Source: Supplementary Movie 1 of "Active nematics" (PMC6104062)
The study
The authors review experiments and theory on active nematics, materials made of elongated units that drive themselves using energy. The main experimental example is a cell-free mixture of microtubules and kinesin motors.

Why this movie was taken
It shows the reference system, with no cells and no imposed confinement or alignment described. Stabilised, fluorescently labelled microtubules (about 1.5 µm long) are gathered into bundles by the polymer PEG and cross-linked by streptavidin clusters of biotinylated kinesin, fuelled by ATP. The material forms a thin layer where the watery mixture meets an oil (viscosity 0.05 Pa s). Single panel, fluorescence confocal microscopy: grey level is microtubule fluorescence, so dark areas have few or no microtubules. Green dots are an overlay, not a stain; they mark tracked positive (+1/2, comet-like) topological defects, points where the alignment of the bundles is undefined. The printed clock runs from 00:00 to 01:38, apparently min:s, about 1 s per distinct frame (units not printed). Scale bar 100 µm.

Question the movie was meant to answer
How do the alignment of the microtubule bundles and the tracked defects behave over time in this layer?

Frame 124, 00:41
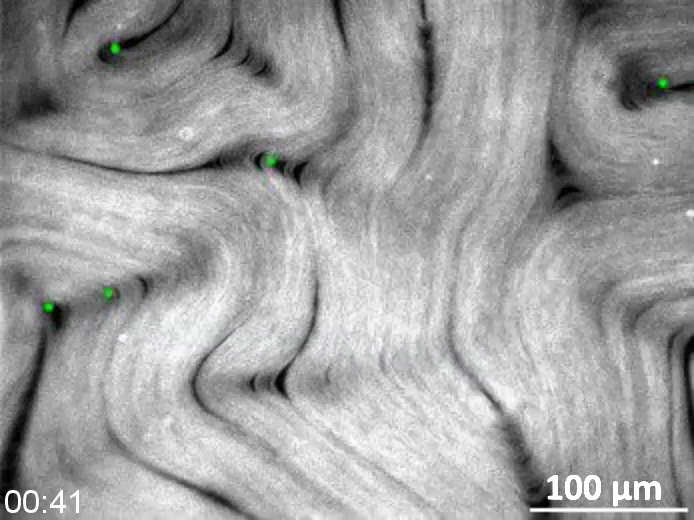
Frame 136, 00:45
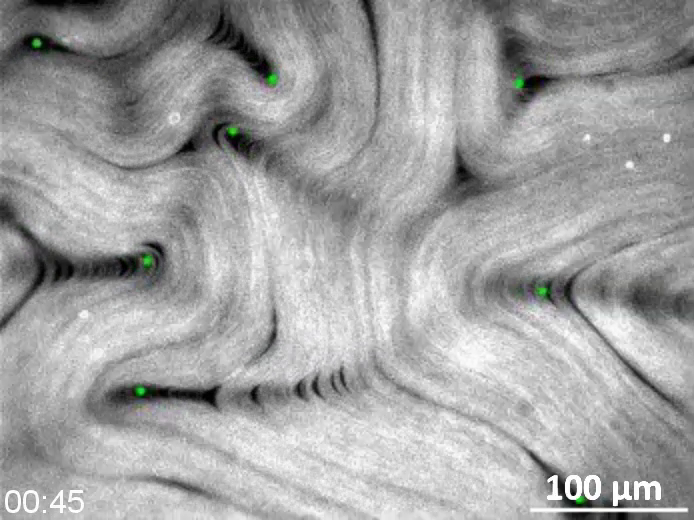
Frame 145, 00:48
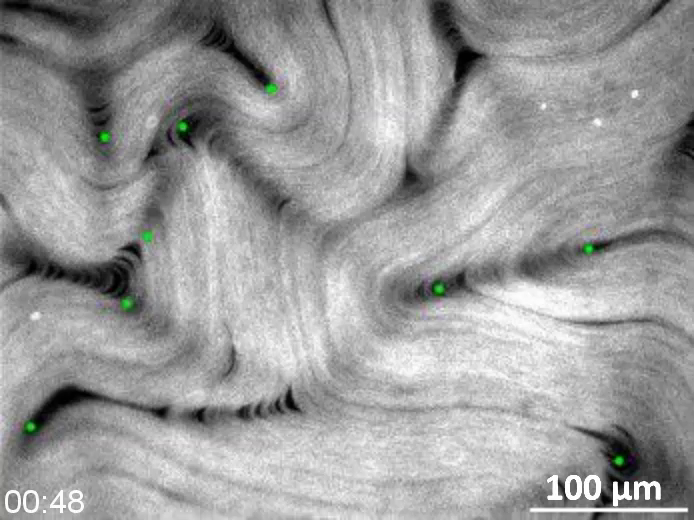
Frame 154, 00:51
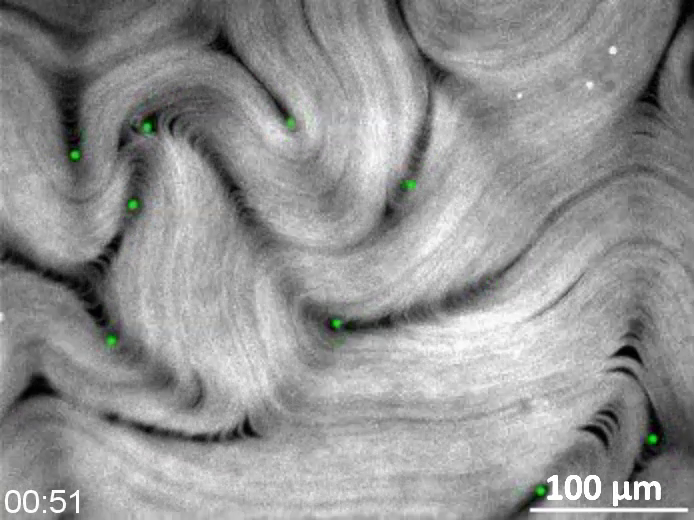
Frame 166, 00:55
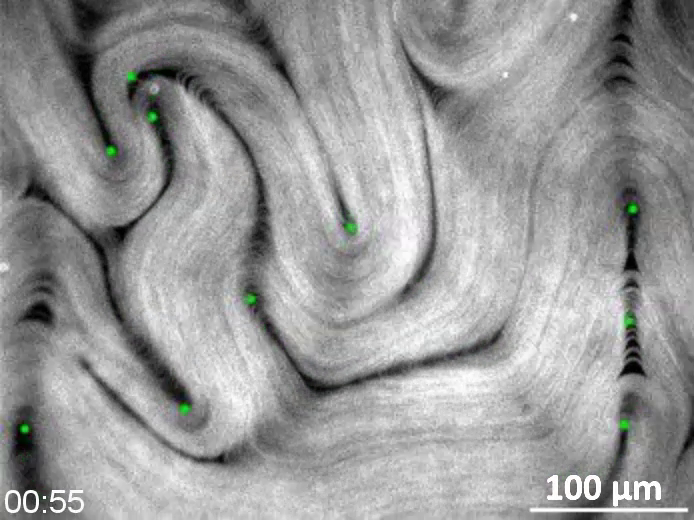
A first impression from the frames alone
Ladder gaps may be hinge voids required by folding, not only cross-link failures. Seen: bent bundles dim along the fold hinge, then crescent gaps open only at the hinge, stacked one above another, while the straight limbs stay dense. Established: when layers of fixed thickness fold into sharp chevrons, geometry forces voids at the hinges (saddle reefs in folded rock). Inference: PEG-held bundles may behave as layers that resist thinning, so a tightening fold must open gaps there whether or not motors detach. This would explain the location and crescent shape of the gaps, the dimming beforehand, and healing when a fold opens, as in the left chevrons that relax by 01:16. The notes favour cross-link failure and do not consider this geometric cause.

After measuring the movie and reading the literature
Sharper microtubule folds lose more density at the crease
In six hand-followed folds of one movie, a sheet of sliding microtubule bundles grew darker at the crease as the fold sharpened, and five of them broke into dark gaps, but direct tests did not support the idea that bundles of fixed thickness force those gaps open.

The tests that the geometric claim needs mostly came out against it. The first reader proposed that ladder gaps at folds are voids forced by geometry, as in folded rock, with bundles acting as layers that resist thinning. Bundles do not resist thinning: they lengthen and narrow by about 7% per image across the movie, and crest limbs lose most of their width. A weaker form, bundles thinning equally at hinge and limb, also fails as measured. Hinges stretched less than limbs in 6 of 6 folds, and in the left chevrons the spacing ratio fell from 0.88 to 0.50 while brightness did not change.

What is seen is nevertheless real. At all three named places, and one further fold, the hinge dims and then breaks into stacked crescents while limbs stay dense. Among six hand-tracked folds, dimming rose with turn angle in 6 of 6 below 125 degrees and large gaps opened in 5 of 6; the one that stayed shallow, the left chevrons, did not gap and so cannot show healing. Straight regions have no such deficit (median ratio 1.00, n=421).

The brightness ratio lies near cos(turn/2), with mean offset within 0.10 in 5 of 6 folds and r=0.88 (fold-bootstrap 0.66-0.97). But a straight line in angle does equally well, and other placements of the line give r from 0.00 upward, the original being the best. An automated search gave r=0.30 and weaker dimming. The formula fails above 125 degrees and background subtraction worsens it. So the angle trend is supported for these folds; the formula is not established.

The best explanation is the known behaviour of this material. Golden et al. report constant extension of bundles, with divergence and falling density only at high curvature, and suggest stiffness as the cause. Here divergence also rises with bend, and folded material dims more than straight material at equal transverse stretch. Cross-link failure alone fits less well, since crest dimming began while its hinge spacing was shrinking, but bonds must still part to make crescents. Stiffness, geometry, bond failure and tilt are not separated: brightness is uncalibrated, there is no depth, and there is one movie.

The source text, Figs 1, 2 and 6, both boxes and the supplement mention voids at defects, fracture and walls but plot no fold measurement. What remains new is small: a measured rise of hinge dimming with fold angle in six folds, and evidence against fixed-thickness layers.

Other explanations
(1) Cross-link or cohesive failure as sole cause, about 20%; as a contributor, likely. For: discrete spaced crescents mean bundles part somewhere; in the central and crest folds (2 of 6) dark fraction jumps near when hinge spacing starts to grow. Against as sole cause: in the crest fold dimming began while hinge spacing was shrinking (3.38 to 2.68 as ratio fell 0.88 to 0.67); straight bundles dim less at equal stretch.
(2) Bending stiffness pushing bundles apart at high curvature, about 40% as main contributor, as suggested by Golden et al.. For: divergence and dimming rise with bend, and outward-sharpening bends are darker (0.10-0.17) than arc-like bends (0.04) at matched curvature. Not separated from geometry.
(3) Fixed-thickness saddle-reef voids, about 5%: limbs thin severalfold.
(4) Geometry with bundles thinning equally at hinge and limb, about 15%: angle trend fits, but direct spacing and stretching tests came out against it.
(5) Tilt or buckling out of plane, about 15%: no depth data; it could produce the early smooth dimming.
(6) Bleaching, display or repeated frames, <3%.

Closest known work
Nearest, opened: PMC10321743 (Golden et al. 2023). Same: kinesin-microtubule nematic at an oil-water interface; constant extension along and contraction across bundles; positive divergence only in high-curvature regions near +1/2 defects, where microtubules are pushed apart and density falls; refilling attributed to depletion. Left as new here: hinge dimming measured against fold turn in six folds of another movie, the ladder form of the gaps, and evidence against fixed-thickness layers.
PMC6104062 (source, opened): walls, defect birth at bends, fracture; no hinge measurement.
PMC4841492 (elastic folding into chevrons) and PMC9730755 (bending of isolated bundles): seen only as search summaries, not opened.
The search covered open papers only; three of the searches on microtubule nematics returned largely unrelated papers.

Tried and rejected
Measurements that went against the reading: line placement matters greatly, with r from -0.00 to 0.88 and rms 0.07-0.24 over 15 placements; the placement used first gave the highest r. Automated search, 4,663 lines without a green dot, many off-centre: r=0.30 (0.24-0.37), ratio 0.82 against 0.66 predicted at 97 deg. Pixel-wise turning likewise showed much weaker dimming than cos(turn/2). A bend-ridge detector found no chevrons above 75 deg (158 kept, r=0.50). Above 125 deg the curve fails: ratio levels near 0.5. The right fold is 0.14 too dark and the bend band 0.10 too bright on average. Subtracting a background of 0.2-0.3 raises rms to 0.11-0.16.
Hinge spacing reversal: the fit crosses zero at 94-95 deg, but fold-bootstrap gives 81-130 and single folds 56-116, so a 90-degree rule is dropped. Gap-onset angle varies with line placement and differs between folds.
Reversibility undecided: opening folds had more dark pixels (0.20 against 0.11 at about 88 deg) but similar mean ratio (0.85 against 0.83), and higher ratio near 119 deg (0.87 against 0.79). This also speaks against one reversible curve.
Bead pairs support extension along bundles (+0.040 +/- 0.013 per image) from only 15 pair-steps, and give less than the flow estimate. Central fold after image 47 and bend band after image 37 were excluded because limb angles broke down.
Could not be run: PEG or motor variation, depth imaging, calibrated density, another movie.

